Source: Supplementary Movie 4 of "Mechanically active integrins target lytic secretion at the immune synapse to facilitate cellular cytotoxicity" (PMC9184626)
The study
The authors use micropatterned surfaces, DNA-based tension sensors and killing assays to ask what sets the sites where cytotoxic T lymphocytes (CTLs) release lytic granules within the immune synapse, the contact with a target.

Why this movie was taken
It shows the tension-probe assay on mouse OT-1 CTLs, with no genetic perturbation stated. The glass replaces the target cell and carries two probes: pMHC-Atto647N (ligand of the T-cell receptor, TCR) and ICAM-1-Cy3B (ligand of the integrin LFA-1). Each ligand sits on a DNA hairpin with a fluorophore and a quencher; the probe brightens when a force able to unwind the hairpin (4.7 pN) is applied. Single panel: probe fluorescence over a grey interference reflection (IRM) image of the cell-glass contact. The description gives pMHC as cyan and ICAM-1 as yellow, but the frames show magenta and yellow; magenta is presumably pMHC. Clock in MM:SS, 00:00 to 18:00, about 20 s per frame. Scale bar 8 µm.

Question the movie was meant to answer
Do CTLs pull on either ligand, and where and when does each probe signal appear under the cell?

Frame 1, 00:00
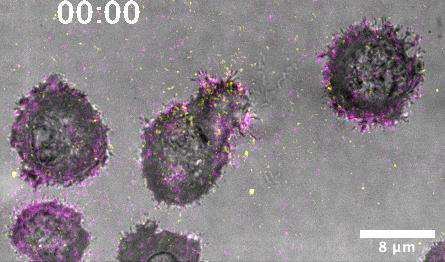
Mouse CTLs are building immune synapses on glass that stands in for a target cell. Normally, TCRs recognise pMHC while LFA-1 grips ICAM-1. Actin polymerising at the synapse edge and flowing inward, together with myosin contraction, can load both bonds, and the cell releases perforin and granzyme into the contact. Here each ligand hangs on a DNA hairpin that lights up only when a receptor pulls hard enough to unfold it (about 4.7 pN), so the probes report force rather than mere binding.

The synapses are already established at clock zero: several CTLs have spread to about 10 µm across, and dark interference marks membrane held close to the glass. Fine protrusions fringe their edges, probably actin-driven. TCR pulling on pMHC is already under way, strongest in patches around the periphery, although the central cell also has a pMHC cluster well inside its contact. LFA-1 pulling on ICAM-1 looks sparser and is clearest in the upper part of that cell and the adjoining lobe, which could be a protrusion or a second CTL. ICAM-1 spots on bare glass are probably unquenched probe, so isolated puncta under cells need caution. The cells also differ, with the lower central one showing little signal from either probe.

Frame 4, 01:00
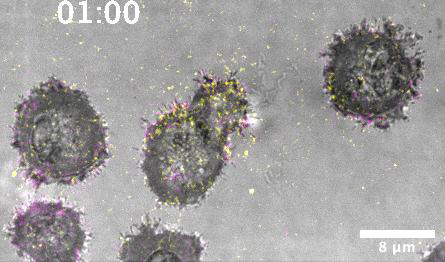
The central CTL and its adjoining lobe now pull harder on ICAM-1. LFA-1 force signal more than triples in the lobe over the minute and builds a dense band along the cell's upper edge, with finer puncta appearing in the cell's interior. The right-hand cell gains a smaller cluster at its left margin, and the left cell gains only sparse, scattered puncta. Bare-glass ICAM-1 spots also brighten, by a little under twofold, so the local enrichment is better evidence than the overall brightness. Probably, inward actin flow is loading LFA-1 bonds there; in migrating T cells, actin-derived tension stabilises this integrin's high-affinity state (PMC5062559).

pMHC signal fades under all cells, fastest in the first 20 s. Background specks on bare glass fade even more steeply, so bleaching or display scaling may explain much of the drop, rather than TCRs letting go. TCR pulling nonetheless remains focal: the central cell keeps its interior pMHC cluster, apart from the densest ICAM-1 band, and the lower-left cell keeps a strong rim. Contacts stay spread, so the synapses persist while their force pattern changes.

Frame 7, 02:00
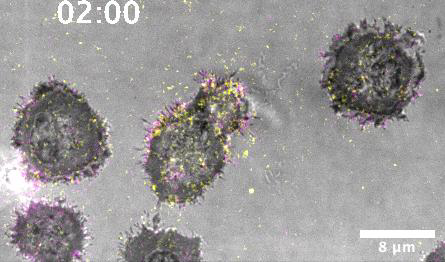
The central CTL and its adjoining lobe are now pulling on both ligands along the same margins. TCR force on pMHC strengthens at the fringe of fine processes, clearly by 01:40, and lies mostly at or just outside the ICAM-1 band, with some overlap. On the cell's left side, the continuous contact edge has begun to draw back by a few tenths of a micrometre and leaves short processes attached to the glass. These are probably part actin-rich protrusion and part retraction fibre, and either would load TCRs bonded along them, while LFA-1 bonds bear load slightly further in. The gain in pMHC signal there is about threefold, much more than on bare glass, and cannot be bleaching, so TCRs are newly loading probes.

LFA-1 pulling also spreads to this cell's lower edge, while the interior pMHC cluster persists with ICAM-1 puncta around it. Force is therefore not confined to the rim.

The left cell gains mixed pMHC and ICAM-1 puncta along its lower margin, although the very bright interference patch alongside makes intensity there less certain. The lower-left cell's dense pMHC rim thins, so neighbouring CTLs do not change in step. All contacts remain spread.

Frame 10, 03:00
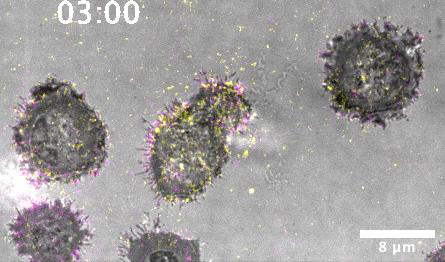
The central CTL's left edge keeps peeling back from the glass, and force at that margin passes from LFA-1 to TCR. As the continuous contact withdraws by another 0.3 µm, it leaves thin processes that still touch the glass where the cell had been, as retraction fibres do. pMHC signal on them nearly doubles and runs further down the left side, while ICAM-1 signal in the same zone falls to about a quarter. TCR bonds on the processes probably stay stretched as the edge pulls away, whereas loaded LFA-1 lets go there or sits further in with the edge. The interior pMHC cluster persists too.

The adjoining lobe meanwhile presses closer to the glass. At 02:00 much of its interior reflected brightly; by 02:20 its upper half has darkened, and by 03:00 close contact covers most of the lobe and broadens its junction with the main contact, so the cell withdraws on one side while flattening on another. Two abutting CTLs remain possible. ICAM-1 force becomes more scattered through the lobe's interior.

The lower-left CTL still pulls mainly on pMHC around its fringe. The right-hand CTL's edge becomes more ragged without a comparable force gain.

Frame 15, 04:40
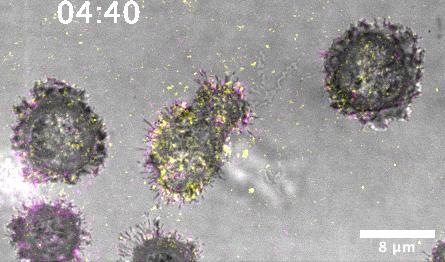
The central CTL continues to retract along its left and lower edges and gathers LFA-1 pulling inside the shrinking contact. By 04:00 its left edge has drawn back about 1 µm since the start, leaving a comb of fibres on the glass. TCR force on these fibres nearly doubles again to a peak at 04:00. ICAM-1 signal thickens along the lower edge from about 04:00, then fills much of the lower interior by 04:40, while bare-glass spots change little, so this is probably local loading of integrin bonds. The interior pMHC cluster remains visible through 04:20, but by 04:40 ICAM-1 signal dominates there. The overlay cannot show whether TCRs released their load or are simply masked.

The lower-central CTL retracts as well: its left edge is about 1.6 µm inside its starting position by 04:40, and long fibres span the gap with only a few pMHC puncta. Leaving fibres does not by itself guarantee strong TCR force.

The lobe stays attached and pulls on both ligands, but a sharper notch now separates it from the main contact. Shifting bright interference beside the notch probably comes from another cell held above the glass. The right-hand CTL keeps its marginal ICAM-1 patch, slightly dimmer at 04:40, and its interior puncta increase. The lower-left CTL still pulls mainly on pMHC.

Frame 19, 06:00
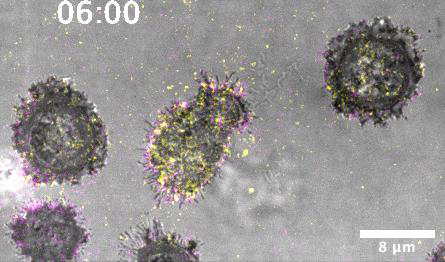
The central CTL finishes drawing LFA-1 force inward from its lower edge while TCR force stays behind on the fibres. ICAM-1 signal in the outer lower zone falls about threefold between 04:40 and 06:00 as the edge recedes, and the interior becomes densely populated; pMHC signal in that vacated zone rises by about half. This repeats on the lower side the LFA-1-to-TCR handover seen earlier on the left. Puncta rearrange between frames in the interior, consistent with bonds breaking and reloading as actin flows beneath them. pMHC puncta remain among them at 05:00, so TCR pulling there had not simply ended by 04:40. A mixed pMHC and ICAM-1 cluster also persists at the lobe's base, showing that the two receptors can be loaded close together away from the outer rim.

The right-hand CTL presses its lower rim back to the glass: the bright reflections there give way to dark protrusions, and dark patches grow in its interior. Its interior ICAM-1 signal rises by about a third, probably because closer membrane lets LFA-1 engage, but TCR force rises little. The left cell's centre also darkens without an obvious force gain, so close contact alone is not enough to open probes.

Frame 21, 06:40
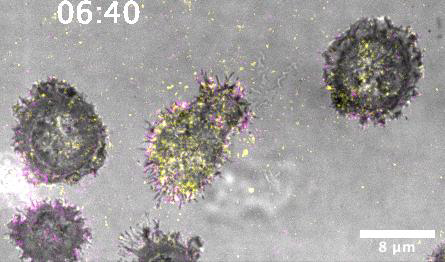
The right-hand CTL builds LFA-1 force in its interior while keeping its rim patch. ICAM-1 signal more than 2 µm inside its edge rises further, to several times the rim average, and the patch of ICAM-1 puncta at its lower-left margin stays dense over membrane held tightly to the glass, with a few pMHC puncta beside it. pMHC signal is weak but remains highest at the rim. This second CTL is therefore arriving at a fringe-TCR, interior-LFA-1 arrangement like the central one's. Its upper rim meanwhile turns paler and patchier, suggesting local lifting.

The central CTL mostly holds its pattern. LFA-1 force condenses into a patch just inside the lower edge, while TCR force stays on the processes outside it, supporting the earlier offset between the two receptors. In the lobe, ICAM-1 signal thins slightly, whereas pMHC remains loaded at the outer margin and in the cluster at its base. The lower-left CTL still pulls mainly on pMHC, with some puncta inside its contact as well as at the fringe.

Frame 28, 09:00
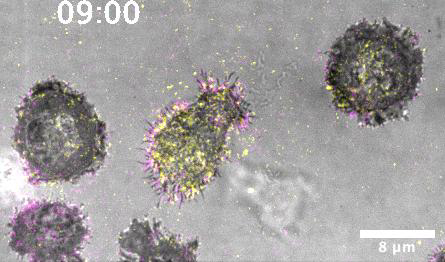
The central CTL sustains its divided force pattern for more than two minutes: TCRs keep pMHC loaded mainly along the fringe of processes and the lobe's outer margin, while LFA-1 bears load across the interior. ICAM-1 puncta become finer and more evenly spread there, and the dense patch inside the lower edge loosens, suggesting continual bond turnover within a stable arrangement.

The lower-left CTL pulls on pMHC somewhat more strongly inside its contact from about 07:20, with little ICAM-1 signal beside it. TCR force can therefore reach well inside the synapse without matching LFA-1 force.

The lower-central CTL starts to re-spread over the fibres it left when its edge drew back. Broader, lobed close contact replaces the comb by 08:00, probably as actin pushes membrane out between them. A few pMHC puncta appear at its edge but do not build up, so contact is regained without a matching rise in force. The right-hand CTL re-flattens its upper rim as its lower rim lifts in places. Its lower-left ICAM-1 patch and its interior ICAM-1 signal both persist at about the same strength.

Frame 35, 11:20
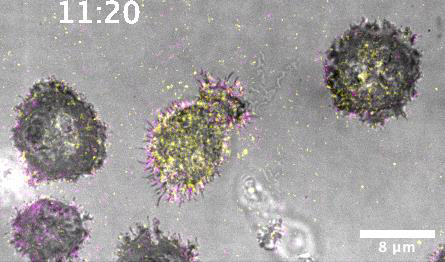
A further cell, probably a CTL, starts to form a synapse below the central one after a long hover. At 09:00 its membrane gives only a blurred, bright interference pattern, as expected if it hangs above the glass. That pattern is continuous with the bright membrane beside the lobe at 02:20 and has drifted several micrometres since, so hovering over the ligands for minutes did not commit the cell to a synapse. A small ragged contact appears beneath its lower part by 10:00. A second, smaller touch on another side at 10:20-10:40 is gone by 11:00, so only one site is stabilised. It darkens and enlarges to about 2-3 µm by 11:20, with pMHC and a few ICAM-1 puncta in and beside it. Both receptors may be pulling within about a minute of close contact, although the patch is too small to rank them. The bright ICAM-1 spot under the cell's other end predates this contact, so it is probably unquenched probe.

The central CTL keeps TCR force on its fringe and LFA-1 force inside, while its lobe contracts and its junction with the main contact narrows. The lower-central CTL fills the gaps between its lobes without a matching force gain. The right-hand CTL keeps its lower-left ICAM-1 patch and gains interior ICAM-1 signal.

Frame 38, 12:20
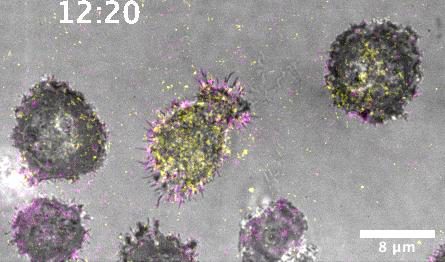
The newly arriving cell, probably a CTL, now spreads quickly into a synapse that pulls mainly on pMHC. Its close contact widens from about 4 µm at 11:40 to 7 µm by 12:20, probably as actin polymerisation pushes its edge outward and flattens membrane that had hung above the glass. pMHC signal appears across the new contact as it forms, with clusters at the margin and inside, whereas ICAM-1 puncta stay few. TCRs therefore seem to bear most of the detectable force here; LFA-1 may be bound but below the opening threshold. Bright reflections along parts of the rim suggest membrane still folded or lifted. The ICAM-1 spot beside it stays put as the overlying cell body withdraws, supporting unquenched probe.

The right-hand CTL gains a pMHC patch at its lower margin while its upper rim brightens, suggesting lifting there. The central CTL keeps its fringe-TCR, interior-LFA-1 arrangement, so the newcomer's pMHC-dominated pattern more closely resembles the lower-left CTL.

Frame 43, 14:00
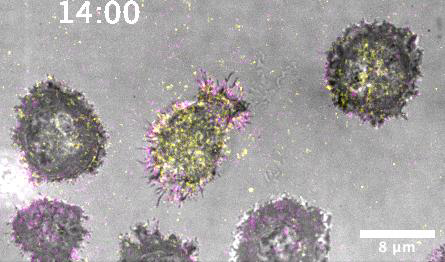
The newcomer, probably a CTL, expands its synapse to roughly 10 µm across by 14:00 while still pulling mainly on pMHC. Its bright, folded rim moves outward, with close contact filling in behind, consistent with actin-driven spreading that flattens spare membrane. From 13:00 its centre reflects more brightly inside a darker ring, so the membrane there has probably lifted slightly. pMHC signal lies in patches around this ring, and a cluster also persists in the pale centre from 13:20, perhaps where TCRs gather or where a small point still touches. ICAM-1 puncta stay sparse, so spreading this far does not require widespread LFA-1 force above the probe threshold.

The right-hand CTL loses most of its lower pMHC patch by about 13:20 as that margin turns ragged, making this another transient force site, but keeps its interior ICAM-1 puncta. Curved interference bands develop inside the left CTL's lower-right margin, perhaps membrane ridges over actomyosin arcs, without a matching force gain. The central CTL keeps its fringe-TCR, interior-LFA-1 pattern.

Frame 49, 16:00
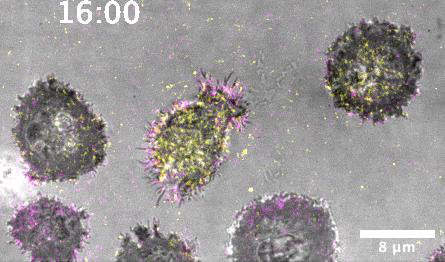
The newcomer slows its spreading and concentrates TCR pulling near one edge. Its contact widens only from about 10 to 11 µm in two minutes, far slower than during its first expansion, suggesting that outward actin growth is nearing balance with inward flow and membrane tension. The pMHC cluster in its pale centre fades by about 15:00, while patches along the upper margin persist and one brightens from 15:20. TCR load therefore shifts outward, toward the leading edge, although lifting of the central membrane could also have unloaded those bonds. ICAM-1 puncta remain sparse, so even a nearly full-sized synapse need not pull detectably on LFA-1.

The left CTL loses its curved interference bands, making those ridges transient, and shows dark contact patches without matching probe signal. The lower-central CTL reopens gaps between its protrusions and gains a small mixed ICAM-1 and pMHC patch on one shoulder by 16:00. The central CTL keeps its fringe-TCR, interior-LFA-1 pattern while individual puncta rearrange.

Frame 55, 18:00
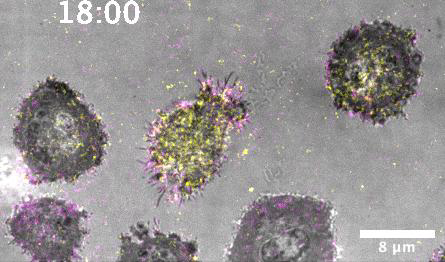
The newcomer, probably a CTL, has nearly finished spreading and now reshapes its synapse as its concentrated TCR pulling weakens and only partly recovers. Its width stays near 11 µm, but the rounded upper margin flattens and gains corners by 17:40-18:00, probably where actin pushes unevenly along the edge. The pMHC patch there holds until about 17:00, breaks into scattered puncta by 17:20, then regains a smaller cluster at much the same place by 18:00, all beneath membrane that still looks close to the glass. The central CTL's fringe keeps strong pMHC signal, so bleaching alone is unlikely; TCR bonds there probably break or relax below threshold and then reload. ICAM-1 signal remains sparse.

The central CTL holds its fringe-TCR, interior-LFA-1 arrangement to the end, while the lower-left CTL still pulls mainly on pMHC, at its edge and inside. The right-hand CTL now shows the same offset more weakly: its ICAM-1 signal is densest in the interior and its pMHC signal at the rim, even as its upper-right rim ruffles briefly. CTLs thus pull on both ligands, but with cell-specific patterns that outlast individual force sites. Without a granule marker here, these sites cannot be tied to secretion.

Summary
CTLs sense a target by pulling on its ligands: actin flow and myosin probably load TCR-pMHC and LFA-1-ICAM-1 bonds, and each probe brightens where force opens its hairpin. At 00:00 several synapses are already spread, with TCR force mostly peripheral. The central CTL builds LFA-1 force along its upper edge and lobe by 01:00. Its left edge then peels back by about 1 µm by 04:00, and its lower edge follows by about 06:00. LFA-1 force moves in with the contact and fills the interior, while TCR force stays on the fibres left behind. From about 06:00 to 18:00 this fringe-TCR, interior-LFA-1 pattern holds while puncta rearrange. The right-hand CTL steadily gains interior LFA-1 force and ends with a weaker version of the same pattern. The lower-left CTL pulls mainly on pMHC throughout. The lower-central CTL retracts until about 06:40 and re-spreads from about 08:00 with little force. A newcomer, probably a CTL, hovers for minutes, touches down by 10:00, widens to 7 µm by 12:20 and about 11 µm by 16:00, pulling mainly on pMHC; its marginal pMHC patch breaks up by 17:20 and partly re-forms by 18:00.

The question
The movie answers this partly. It shows clearly that CTLs can pull on both ligands. ICAM-1 signal under the central and right-hand cells rises many-fold, although bare-glass ICAM-1 spots fade by about half after 04:00. pMHC signal rises on the central cell's fringe from 01:20 to 04:00, far more than on glass; slow pMHC gains later are less secure because glass specks brighten too. TCR force favours the fringe and LFA-1 force the interior in these two cells. This is not a general rule: the lower-left cell and the newcomer show mainly pMHC force, including inside the contact, and in the paper's control CTLs (Supplementary Movie 6) ICAM-1 force often forms a peripheral ring while pMHC force later fills the contact. Onset is visible only in the newcomer, where pMHC and a few ICAM-1 puncta accompany close contact at 10:00-11:20. The overlay and few cells prevent ranking force or linking it to secretion.

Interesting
First, force at a retreating edge passes from LFA-1 to TCR. As the central CTL's edge withdraws, ICAM-1 signal leaves the vacated zone while pMHC signal grows on the fibres. Integrin bonds may need the actin network of the contact, while TCRs stay stretched on anchored fibres. I am confident of the sequence, not the cause; the lower-central cell's fibres carry little force. F-actin and myosin imaging, with myosin inhibition during retraction, would test it.

Second, the fringe-TCR, interior-LFA-1 pattern reverses the classical bullseye, in which TCRs gather centrally inside an LFA-1 ring. Immobile ligands may prevent inward movement; in other T cells, immobilising ICAM-1 alone stops TCR microclusters centralising (PMC12993941). In migrating OT-1 cells the two forces also separate, with LFA-1 force at the lamella and TCR force mostly in the focal zone (PMC8880789). I am fairly sure of the offset in two cells here. Mobile ligands would test the cause.

Third, the newcomer spreads with little ICAM-1 force, and neighbours differ persistently in which ligand they load. Activation history, integrin affinity or uneven probe density could explain this. Talin-depleted CTLs (Supplementary Movie 5) also spread and pull on pMHC with ICAM-1 signal close to background, which supports spreading without strong LFA-1 force. Lower-threshold probes, an LFA-1 activation reporter and probe-density calibration would test whether LFA-1 is bound but below threshold.

